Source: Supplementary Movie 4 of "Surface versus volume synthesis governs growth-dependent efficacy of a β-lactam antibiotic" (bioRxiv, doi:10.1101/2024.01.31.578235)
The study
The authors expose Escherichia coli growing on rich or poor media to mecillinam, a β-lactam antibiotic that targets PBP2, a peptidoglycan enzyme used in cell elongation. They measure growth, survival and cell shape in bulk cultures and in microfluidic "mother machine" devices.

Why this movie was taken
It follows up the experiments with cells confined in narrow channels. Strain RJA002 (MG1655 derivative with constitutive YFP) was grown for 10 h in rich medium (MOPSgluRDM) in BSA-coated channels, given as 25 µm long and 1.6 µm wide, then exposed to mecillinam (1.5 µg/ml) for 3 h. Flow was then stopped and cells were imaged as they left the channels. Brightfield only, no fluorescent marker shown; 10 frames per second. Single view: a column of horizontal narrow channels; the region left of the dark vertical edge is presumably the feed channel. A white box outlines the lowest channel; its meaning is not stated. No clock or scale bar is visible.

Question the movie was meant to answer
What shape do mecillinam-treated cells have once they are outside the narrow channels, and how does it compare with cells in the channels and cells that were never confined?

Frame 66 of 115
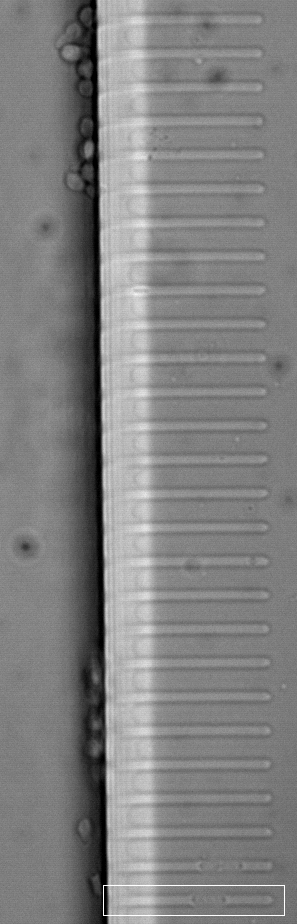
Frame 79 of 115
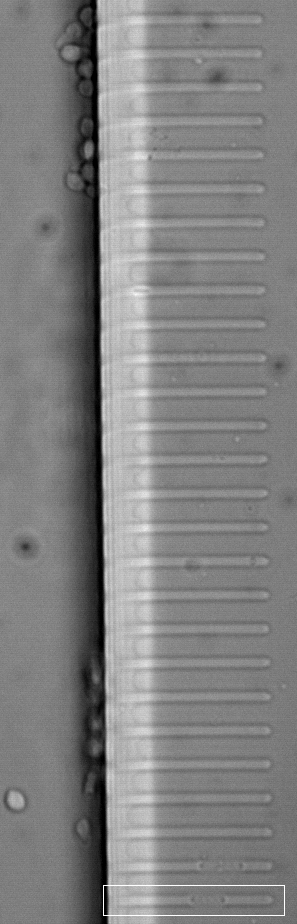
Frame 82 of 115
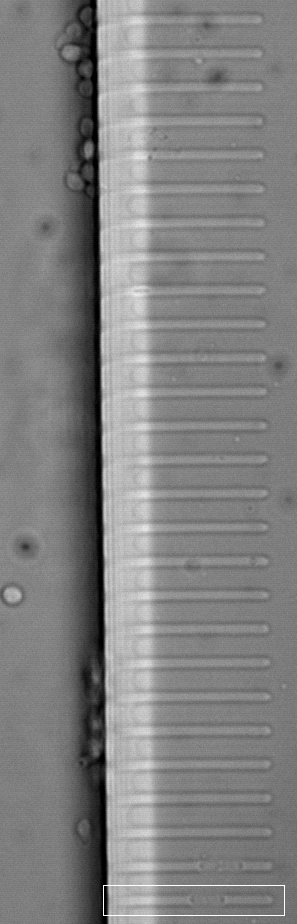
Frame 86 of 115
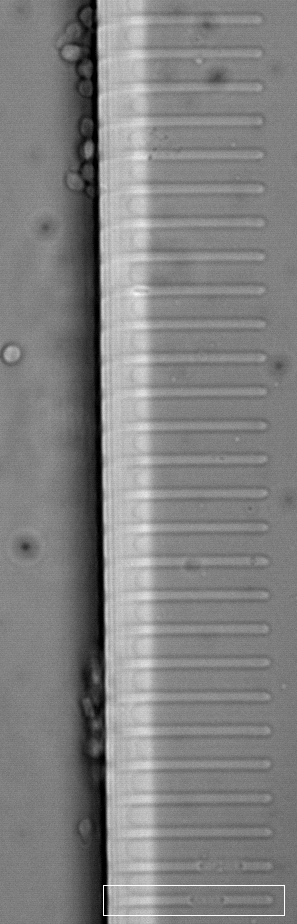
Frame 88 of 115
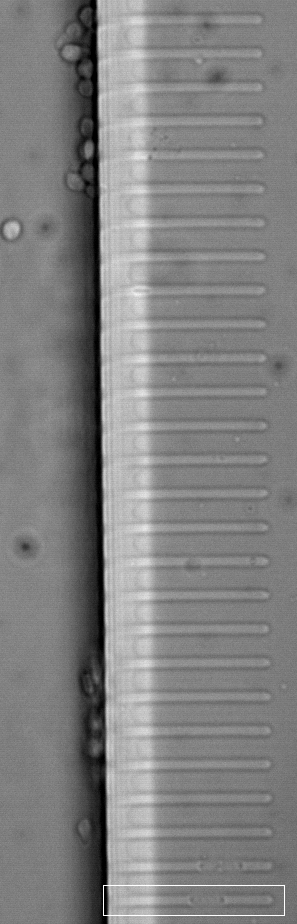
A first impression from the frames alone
A cell from a narrow channel stays a near-channel-width rod for almost 5 s after release, despite 3 h of mecillinam. Seen: after exit the cell is about 3-3.5 µm long and 1.3-1.8 µm wide. It shows straight sides in frames 98-108 and no progressive widening before it leaves. Lodged cells and a passing plump cell are about 2.5-3 µm across. Established: mecillinam blocks PBP2, and unconfined growing cells round up. Inference: the channel does not merely squeeze a sphere elastically, because most elastic recoil should be over within seconds, so the rod form is built into the wall. Limits: one released cell, seconds of viewing, and rounded cells of unknown history.

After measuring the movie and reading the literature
Channel-grown, drug-treated bacterium stays rod-shaped just after release
One E. coli cell (1 of 1 seen leaving) held in a narrow channel during three hours of a rod-disrupting antibiotic comes out as a rod and does not measurably widen over the next four seconds, which is the result the authors made this movie to show and already plot.

Mecillinam blocks PBP2, which builds the side wall of rod-shaped E. coli; unconfined cells swell and round up. This movie asks what happens when a cell kept in a 1.6 µm channel through three hours of drug comes out.

What is untested comes first. Only one cell is released (1 of 1). Its growth under drug was not seen, its width in the channel could not be measured on the same scale, and anything in the first tenth of a second is missed. One test went against a perfectly unchanged shape: apparent length falls from 4.0-4.5 µm in the channel to about 2.7-3.7 µm outside, depending on the measure. The optics differ and the value was already shrinking near the bright mouth, but partial recoil at exit is not excluded.

The observation itself holds. The cell leaves the boxed channel at frames 63-64 and can be followed to about frame 113. In-plane width is 1.26 µm in the first 0.8 s and 1.27 µm from 3.1 to 4.3 s, a change of 0.00 ± 0.05 µm. Two other width measures drift in opposite directions, so a cautious limit is 0.1-0.2 µm. A plump cell reads 2.26 µm by the same rule. Round-looking moments are end-on views during tumbling.

Before leaving, the cell erases both wall lines of its channel, as its resident neighbour does, so it probably filled the channel. Outside, its halo width still matches the channel spacing.

The interpretation is partly supported. A rod held by its wall is the best reading. E. coli squeezed for under a minute springs back, while cells grown under compression keep most of the imposed shape. In Movie 1, other confined cells widen and divide during the same period of drug. Whether this cell's wall was built as a rod during drug, or simply inherited from before, is not shown. Rounding outside takes hours in Movie 2, so seconds of stability are expected if shape changes through growth.

None of this is new. The authors predicted persistence from wall rigidity, made this movie to check it, say the rod was maintained, and plot exited, confined and unconfined widths in Figure 5d. Only the single-cell time trace is unreported.

Two cautions for readers of the paper: confined width at 13 h differs between Figure 5b (about 1.5 µm) and 5d (about 1.08 µm), and the curves in Figure 5b and Supplementary Figure 3 look the same by eye although the media differ (not overlaid). I therefore did not rely on Figure 5b for widening.

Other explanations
1. Inherited rod: little growth under drug, so the pre-drug rod is simply kept. For: released width (1.26 µm) and Figure 5d exited median (about 1.1 µm) are no wider than the roughly 1.25 µm plotted before drug. Against: in Movie 1 confined cells widen and divide; the cell seems to fill its channel. About 15%. It too is a rod held by the wall.
2. Elastic squeeze of a rounder cell. Fast version: recoil finished before the first frame would leave a rounder cell, but a rod is seen; a partial recoil remains open because of the length drop. Slow version: bent non-growing filaments relaxed over about 1.5 min, longer than this movie. Against: short-compression recoil is immediate and change is 0.00 ± 0.05 µm. About 8% as the main cause.
3. Imaging artefact making a round cell look like a rod. Against: rod in many orientations while tumbling, and the plump cell reads 2.26 µm. About 1%.
4. Wrong cell: identity swapped while passing lodged cells in frames 73-91. Against: continuous positions, lodged cells unchanged, rods before and after. About 1%.

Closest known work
Nearest: source preprint 10.1101/2024.01.31.578235 (opened). Same cells, same result, same rigid-wall reasoning. Left as new: only a per-cell time trace from one cell.
PMC4471898, Si 2015 (opened): pressed E. coli recover at once after <1 min, but after longer growth under compression recover partly, keep most of the flat shape, and return to rods over 2-4 generations; A22-treated cells were also compressed. It summarises earlier chamber and constriction work in which altered shapes recover only after growth. Differs: flattening, no mecillinam.
PMC3879274 (opened, passages): growing filaments keep part of a flow-induced bend; non-growing ones relax in about 1.5 min. Differs: bending, no drug.
PMC7576201 (opened, passages): A22-treated E. coli moulded to channel widths of 0.8-2.8 µm. Differs: A22; no release test in the passages read.
PMC12528386 (opened, passages): confinement widens cells and activates Rcs. Differs: no release test in the passages read.
PMC4000856: not in the open collection, not read.

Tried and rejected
In-channel width by half-maximum (0.53-0.58 µm): rejected, because a check shows it measures one erased wall line, not the cell. In-channel length: reported but not trusted; the wall-line and interior signatures disagree in early frames (4.5 versus 1.3-2.6 µm) and agree only later. Whole-cell masks: include the halo, used for tracking only. Apparent rounding at frames 94, 103-104, 110: end-on or tilted views. Movie 2 in-channel widths: cells merged in segmentation. Release-to-rounding time from Movies 2 and 3: exit times not resolved and some cells were outside before drug.

